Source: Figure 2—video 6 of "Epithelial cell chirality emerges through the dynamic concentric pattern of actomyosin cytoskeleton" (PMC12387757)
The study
The authors culture isolated Caco-2 cells (human colorectal adenocarcinoma epithelial line) on collagen-coated glass, film the nucleus, cytoplasm and actin, and use inhibitors and siRNAs to test which cytoskeletal components matter for left–right asymmetric (chiral) behaviour of a single cell.

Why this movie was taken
It is one of the knockdown tests. The cell expresses Lifeact-RFP, which labels F-actin, and was treated with siRNA against DIAPH2, a formin (a regulator of actin polymerization). Left panel: differential interference contrast (DIC). Right panel: Lifeact-RFP fluorescence, in red. The line with two dots (red on the left, yellow on the right) is an overlay, not a structure; in the paper's method such lines join two manually tracked nucleoli. The live-imaging methods give one image every 15 min, with fluorescence a maximum projection of 7 planes 0.5 µm apart, viewed from above. The printed clock runs from 0 to 285 min in the usable frames. Scale bar 20 µm.

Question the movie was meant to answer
With DIAPH2 reduced, how do the nucleus and cytoplasm behave over time, and how is F-actin arranged?

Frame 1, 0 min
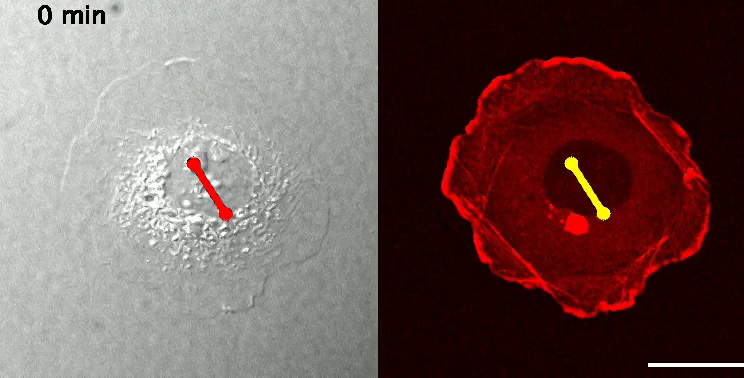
A single Caco-2 cell, with no neighbours to orient it, has spread on collagen into a thin disc roughly 50 µm across. Its nucleus, which excludes Lifeact, sits within a thick granular cytoplasm of organelles and vesicles that stands out in DIC and thins into a smooth, flat lamella. At the margin, Arp2/3-type branched actin normally pushes the membrane outward, while myosin II pulls on bundled filaments anchored at adhesions. Formins such as DIAPH2 elongate unbranched filaments. Because actin is helical, formin growth or myosin sliding can twist filaments with a fixed handedness, and in other adherent cells this has been linked to chiral swirling. The experiment asks whether lowering DIAPH2 alters such motion, with the two tracked nucleoli reporting nuclear orientation.

At this point the cell is well spread and still builds F-actin: Lifeact is concentrated in a nearly continuous, scalloped rim, probably lamellipodial. Straight bundles run as chords just inside the edge, several crossing, and probably carry tension between adhesions; the central cytoplasm has only weak, diffuse signal. The intense body beside the nucleus could be an actin-rich structure or a Lifeact aggregate. Depletion efficiency cannot be judged here, and one frame cannot reveal rotation.

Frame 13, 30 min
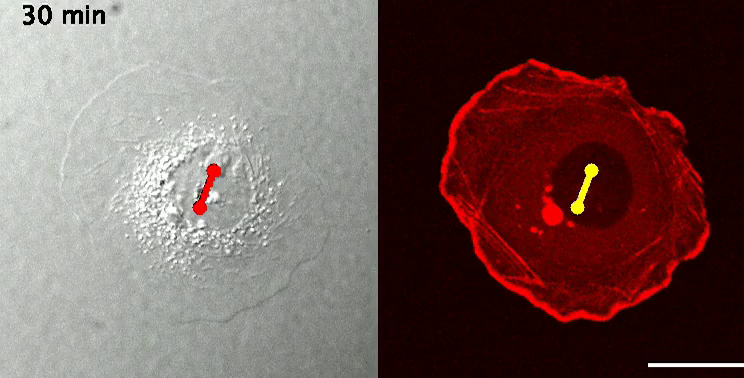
The nucleus turns clockwise, viewed from above, and the perinuclear cytoplasm turns with it. The nucleolar axis swings about 55° in 30 min, through roughly 20° and then 30° in successive intervals. The Lifeact-bright body outside the nucleus travels about 40° the same way, so the nucleus is probably being carried in a swirling cytoplasm rather than spinning alone. The nucleoli also appear closer together as the nucleus becomes rounder, so tilt or deformation may contribute to the measured angle.

The cell as a whole does not turn as a rigid disc: the long chordal actin bundle at one flank stays nearly in place, probably held by adhesions. Meanwhile the margin remodels, with one edge sector retracting into a notch, fine bundles becoming clearer inside the margin, and a concave sector elsewhere filling out.

Torque could come from myosin acting on actin with a handed bias, but no flow of filaments is resolved here. DIAPH2 siRNA has not abolished turning in this cell, nor slowed it here: the study's untreated cell turns the same way at about 20° per 15 min. Residual DIAPH2 or other formins could suffice.

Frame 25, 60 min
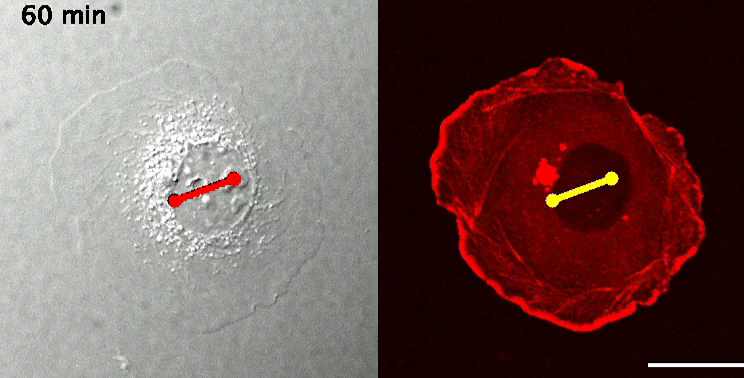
The nucleus and surrounding cytoplasm keep swirling clockwise. The nucleolar axis turns about 48°, roughly 30° and then 18°, while the Lifeact-bright body goes about 50–55° around the nucleus at a steadier pace. The uneven axis need not mean slowing: the nucleoli separate from about 8 to 13 µm, with one reaching the nuclear edge, so the nucleus is probably also tilting or its nucleoli are moving. The bright body breaks into a lobed cluster, making a cluster of vesicles or aggregates likelier than one rigid actin structure.

F-actin at the periphery reorganizes without turning with the core. The flank bundle I described as nearly fixed has thinned and shifted slightly inward, while long bundles now outline a polygon around the central cytoplasm. Beyond them the lamella advances in lobes, leaving notches where bundles meet the edge, probably under tension at adhesions. Persistent swirling beside changing bundles suggests that it does not depend on one particular bundle; its driver remains unresolved.

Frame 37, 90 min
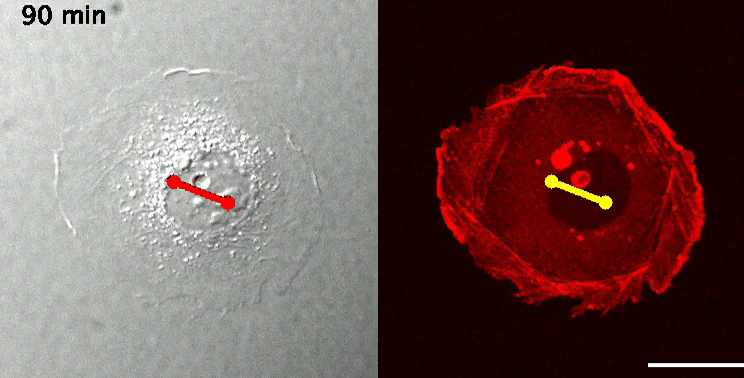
The core keeps swirling clockwise while the periphery switches from protrusion toward retraction. The nucleolar axis turns about 42°, an even 20° or so per interval, with the nucleoli still about 12–13 µm apart, so tilt probably distorts this reading less than before. The Lifeact-bright cluster moves about 30–35° the same way around the nucleus, so nucleus and cytoplasm remain roughly coupled.

At the edge, the cell loses much of its smooth, continuous F-actin rim. One margin withdraws several micrometres, leaving ragged spikes, probably retraction fibres held at adhesions, while bundles there gather into a dense band. Elsewhere, notches even out. Contraction by myosin or weaker branched-actin assembly could explain this. Turning continues at a similar pace, so it does not closely track lamellipodial protrusion.

An F-actin arc, then a ring, appears around a vacuole-like body overlapping the nucleus in DIC, suggesting actin recruitment to a vesicle above or indenting it, though a focus shift is possible.

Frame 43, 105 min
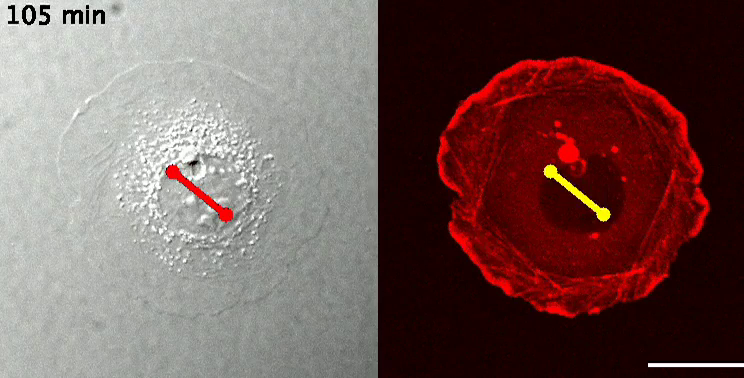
The cell goes back to protruding while its core keeps swirling clockwise. Within one 15 min interval the ragged, spiky margin is replaced by a bright, nearly continuous F-actin rim on broad convex lobes, so the retraction at 90 min was transient. New lamella extends beyond the dense band at the former edge, probably through renewed Arp2/3-type branched assembly, while notches persist between some lobes. Much of the inner bundle polygon stays in place, probably anchored by adhesions.

The nucleolar axis turns about 18°, close to its recent pace, and the Lifeact-bright cluster moves roughly 25° the same way around the nucleus. Turning therefore persists through both retraction and re-spreading. The nucleoli separate slightly, to about 14 µm, so some tilt or deformation remains possible.

The Lifeact ring dims and opens as its vacuole-like body comes to lie at the nuclear edge beside the cluster. Actin may be disassembling from it, though a focus change could contribute.

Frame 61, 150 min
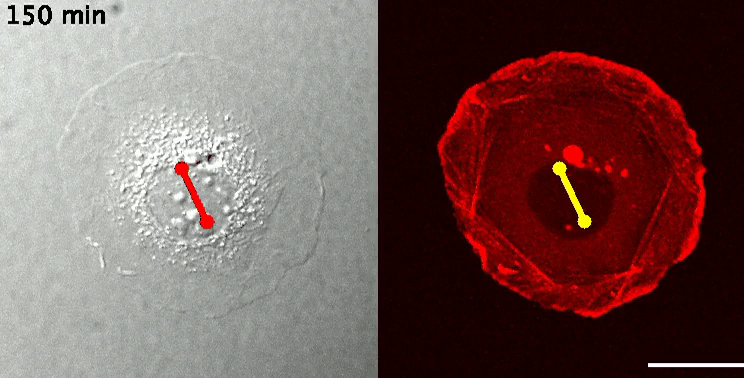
The core keeps turning clockwise but slows abruptly after 105 min. The nucleolar axis advances only about 26° in 45 min, a steady 8–9° per 15 min interval against the earlier 18–20°. The Lifeact-bright body slows too, moving roughly 20° around the nucleus, so the swirl as a whole has probably weakened; two markers slowing together argue against tilt alone. The nucleus also shifts about 3 µm, clockwise about the cell centre, which fits its being carried by the swirling cytoplasm. Smaller puncta now string out along the nuclear edge, and the Lifeact ring is gone by 120 min.

The margin goes through another protrusion–retraction cycle: the lateral notch fills by 120 min, and that flank pulls back almost 3 µm, turning ragged and losing its bright rim, by 135 min. It regains some rim by 150 min without yet re-advancing. Inside, bundles sharpen into a nearly hexagonal frame with little net rotation, probably tensioned between adhesions. Stiffer peripheral actin might resist the swirl, or myosin-driven flow may have fallen; neither is measured, and slowing alone cannot be attributed to DIAPH2 loss.

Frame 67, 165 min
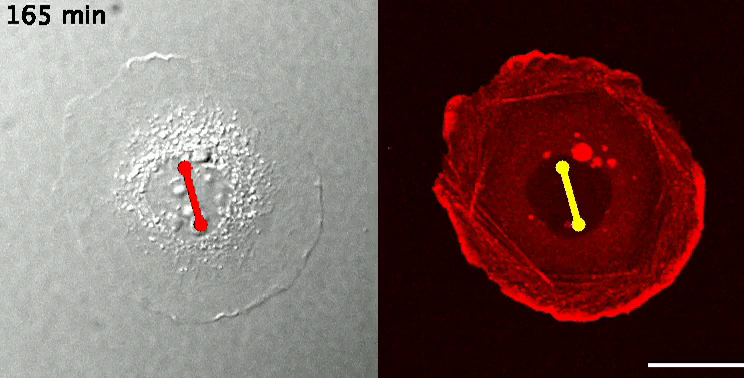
The core keeps turning clockwise at its slower pace: the nucleolar axis advances about 9°, and the large Lifeact-bright body moves roughly 10–15° the same way around the nucleus. The nucleoli stay about 12 µm apart, so a large change in tilt is unlikely.

The cell meanwhile polarizes its edge. One flank fills its notches and builds a thick, nearly continuous F-actin rim, probably branched lamellipodial actin. Just inside it, the hexagon's bundle dims and the bright node where bundles met disappears, as if an adhesion-anchored tension site had released and let the membrane advance. On neighbouring flanks, the upper margin pulls in, loses its rim and shows fine bundles up to a ragged edge, with a notch farther along. The bundle at the opposite flank persists as parallel strands.

Partial loss of the frame brings no recovery in speed, which weakly argues against my suggestion that stiff peripheral bundles slow the swirl.

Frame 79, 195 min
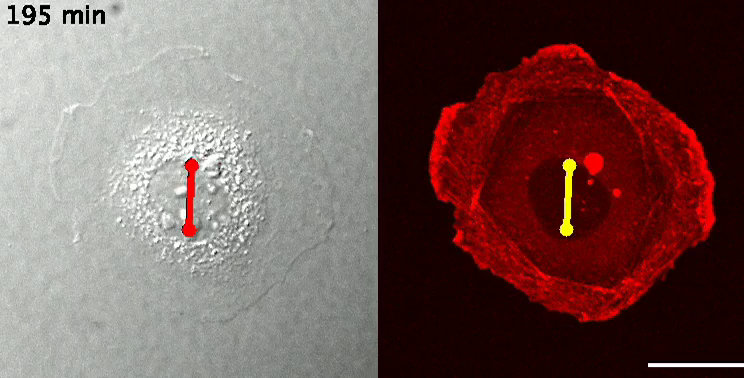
The core keeps turning clockwise at its slower, steady pace: the nucleolar axis advances about 18° in 30 min, 8–10° per interval. The large Lifeact-bright body is also about 15–20° further around the nucleus, but nearly all of that comes before 180 min. Nearby puncta are lost and the body briefly becomes lobed, perhaps by fusing with them, so it is now a poorer tracer, though cytoplasmic coupling could also vary.

The margin meanwhile swaps its active sectors. The flank with the thick F-actin rim breaks into notches by 180 min, then withdraws to a nearly straight, ragged edge by 195 min, while the neighbouring flank and a lobe on the opposite side advance with bright rims. Bundles redraw the polygon along the retracting flank, and a bright corner reappears, perhaps because actomyosin tension has been restored at adhesions. Turning speed barely changes as the frame dissolves and reforms, further weakening the idea that it brakes the swirl.

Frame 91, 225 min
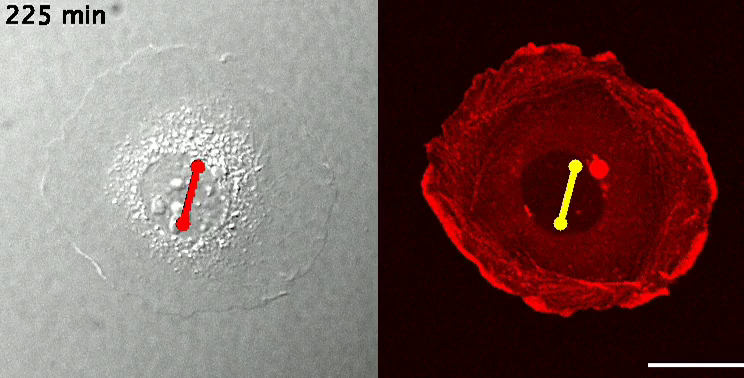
The core still turns clockwise but has slowed again: the nucleolar axis advances only about 12°, roughly 6° per interval. The large Lifeact-bright body, now compact and round, moves about 20° the same way around the nucleus. Cytoplasm near this body may therefore be slipping past a lagging nucleus, though slight nuclear tilt or the body's own movement could account for the difference. Small puncta and short rods appear around the nucleus at 210 min, and most are gone by 225 min.

Much of the margin rebuilds a bright F-actin rim by 210 min, but the flank that had withdrawn stays dim and ragged. By 225 min that flank re-extends by about 2 µm with a thick rim and the opposite lateral flank also advances, while the upper flank turns ragged. Where the withdrawn flank re-extends, as at 165 min, the inner bundles and bright corner fade, supporting a link between local release of tension and protrusion. The upper straight chord gives way to a curved bundle, so the polygon is becoming more ring-like. Turning slows even as this frame loosens, again arguing against it as the brake.

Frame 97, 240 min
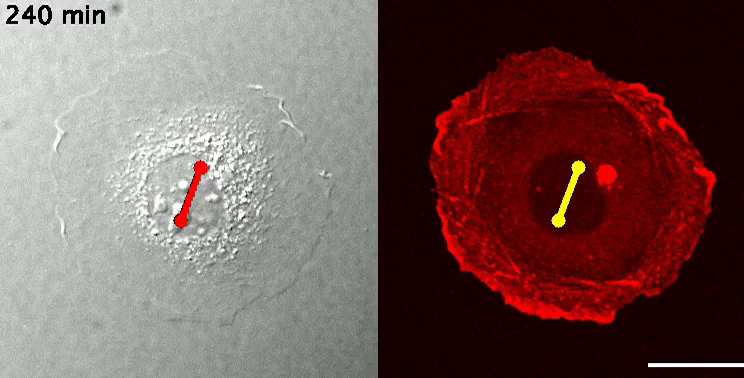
The core keeps turning clockwise at its reduced pace: the nucleolar axis advances about 6° with the nucleoli still roughly 12 µm apart. The Lifeact-bright body moves about 8° the same way around the nucleus, so the mismatch I read as cytoplasmic slippage has nearly closed and was probably small or intermittent. The short rod at the nuclear edge is gone.

The cell again swaps its active edge. The flank with the thick F-actin rim turns ragged and pulls in, leaving short bright folds that coincide with raised ridges in DIC, probably ruffles where lamellipodium has lifted and is folding back. The opposite flank also draws in, while the lower margin advances slightly behind a thick rim, probably of branched actin.

Straight bundles reappear along the upper side, so the frame's shift toward a ring was only partial. Because they return without changing turning speed, the swirl again seems largely independent of these bundles.

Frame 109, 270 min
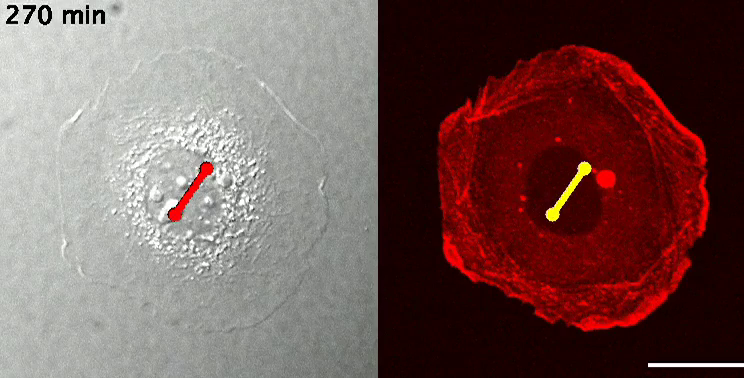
The core keeps turning clockwise at its reduced pace: the nucleolar axis advances about 15° in 30 min, roughly 7° per interval, with the nucleoli still about 12 µm apart. The Lifeact-bright body moves about 10° the same way around the nucleus, so nucleus and nearby cytoplasm remain roughly coupled. Small puncta line the nuclear edge beside this body at 255 min; most are gone by 270 min, when others appear on the opposite side, too changeable to serve as tracers.

The flank that had been ruffling first loses its bright rim and turns ragged, then rebuilds a thick F-actin rim by 270 min. Bundles remain just inside it, and a sharp corner forms lower along that side. Protrusion there evidently does not require the inner frame to dissolve, which weakens the link I proposed at 225 min.

At the opposite upper corner, bundles converge on a spiky notch, probably an adhesion under tension. The upper bundle there tilts counterclockwise, so the swirl is not simply dragging the frame around; local remodelling is likelier.

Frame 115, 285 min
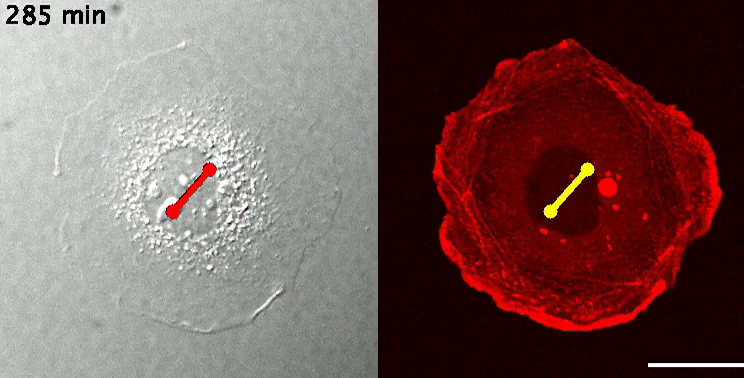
The core keeps turning clockwise at its reduced pace to the end: the nucleolar axis advances about 6°, with the nucleoli still about 12 µm apart, and the large Lifeact-bright body moves about 10° the same way around the nucleus. Over 285 min the axis has turned roughly 255°, about 160° of it in the first 105 min, with no reversal between sampled frames. This DIAPH2-siRNA cell therefore sustains swirling of one handedness. The study's untreated cell turns the same way at about 20° per interval without such slowing, so this cell matches it early and falls behind later; one cell of each cannot tie that to the knockdown.

The margin again swaps its active sectors. New lamella fills the spiky notch at the upper corner, so adhesions there have probably released. The lower margin smooths behind a thick F-actin rim, probably branched actin, and one lateral lobe advances nearly 2 µm, while the upper flank beside it pulls in and turns ragged. The cell now covers about a fifth more area than at the start, so the slower swirl does not reflect a cell rounding up. Inner bundles still frame the core as a polygon, remodelling without rotating with it. The driver of the swirl remains unresolved.

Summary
An isolated Caco-2 cell couples its nucleus to a swirling cytoplasm while its outer F-actin stays largely non-rotating. Over 285 min the nucleolar axis turns about 255° clockwise, viewed from above, without reversing between sampled frames. The Lifeact-bright body goes about 250° around the nucleus in the same direction, so tilt or moving nucleoli cannot explain the turning. The nucleus also shifts several micrometres from one side of the cell centre to the other, in a clockwise arc, as if carried by the cytoplasm. The swirl is fast until about 105 min (roughly 160°, with tilt affecting early steps), drops abruptly to 8–10° per 15 min until 195 min, then to about 6–8°.

Meanwhile the cell spreads to cover about a fifth more area, and its margin cycles locally between bright, probably Arp2/3-driven lamellipodial rims (0, 105, 165 min) and ragged retracting edges (90, 135, 195 min). Straight bundles, sparse chords at 0 min, form a polygon around the core from 60 min, then dissolve and return locally. Adhesions probably hold this frame under tension. Formin- or myosin-driven twisting of helical actin is a plausible source of torque, but the movie shows neither filament flow nor the driver.

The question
The movie answers this partly. It clearly shows that in this DIAPH2-siRNA cell the nucleus and surrounding cytoplasm keep turning clockwise, slowing after about 105 min (compare 0, 90, 165, 225 and 285 min). F-actin forms a changeable peripheral rim and straight, chord-like bundles, polygonal at 165 and 285 min and more ring-like at 225 min, with weak diffuse signal over the core and no resolved rotating network. The study's untreated cell turns the same way at about 20° per 15 min for 420 min, and also has a bright rim and peripheral chords. The DIAPH2-siRNA cell matches that rate early but later falls to less than half of it. DIAPH2 at normal levels is therefore probably not essential for turning or its direction. In fibroblasts, likewise, depleting mDia3, the DIAPH2 product (PMC13632457), had no apparent effect on actin chirality, whereas losing mDia1 abolished it (PMC9922260). The movie cannot show how much DIAPH2 remained, whether other formins compensate, or whether the late slowing comes from the knockdown rather than cell-to-cell variation.

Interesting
1. The swirl slows to less than half its early rate after 105 min although the cell keeps spreading. Contractility or cytoplasmic fluidity may fall, or DIAPH2 loss may make turning less persistent. Light damage is less likely, as the untreated cell filmed at the same interval does not slow this way, but is not excluded. The slowing is fairly certain, its cause unknown. Filming many control-siRNA and DIAPH2-siRNA cells and imaging myosin II would help.

2. The bundle polygon remodels without turning with the core, and its local loss or return does not consistently change turning speed. A slip zone may separate anchored bundles from moving cytoplasm, with torque generated elsewhere. Decoupling is fairly certain, the slip zone a guess. Fast imaging of actin speckles, myosin and paxillin at several heights, plus laser cutting of bundles, could test it.

3. A Lifeact ring forms on a vacuole-like body overlapping the nucleus: the body is already visible in DIC at 60 min, gains an arc at 75 and a ring at 90, which opens at 105 and is gone by 120 min. It could be transient actin coating a vesicle, though focus or Lifeact aggregation could mimic it; confidence is low. Phalloidin staining with endosomal and nuclear-envelope markers, in three dimensions, could distinguish these.

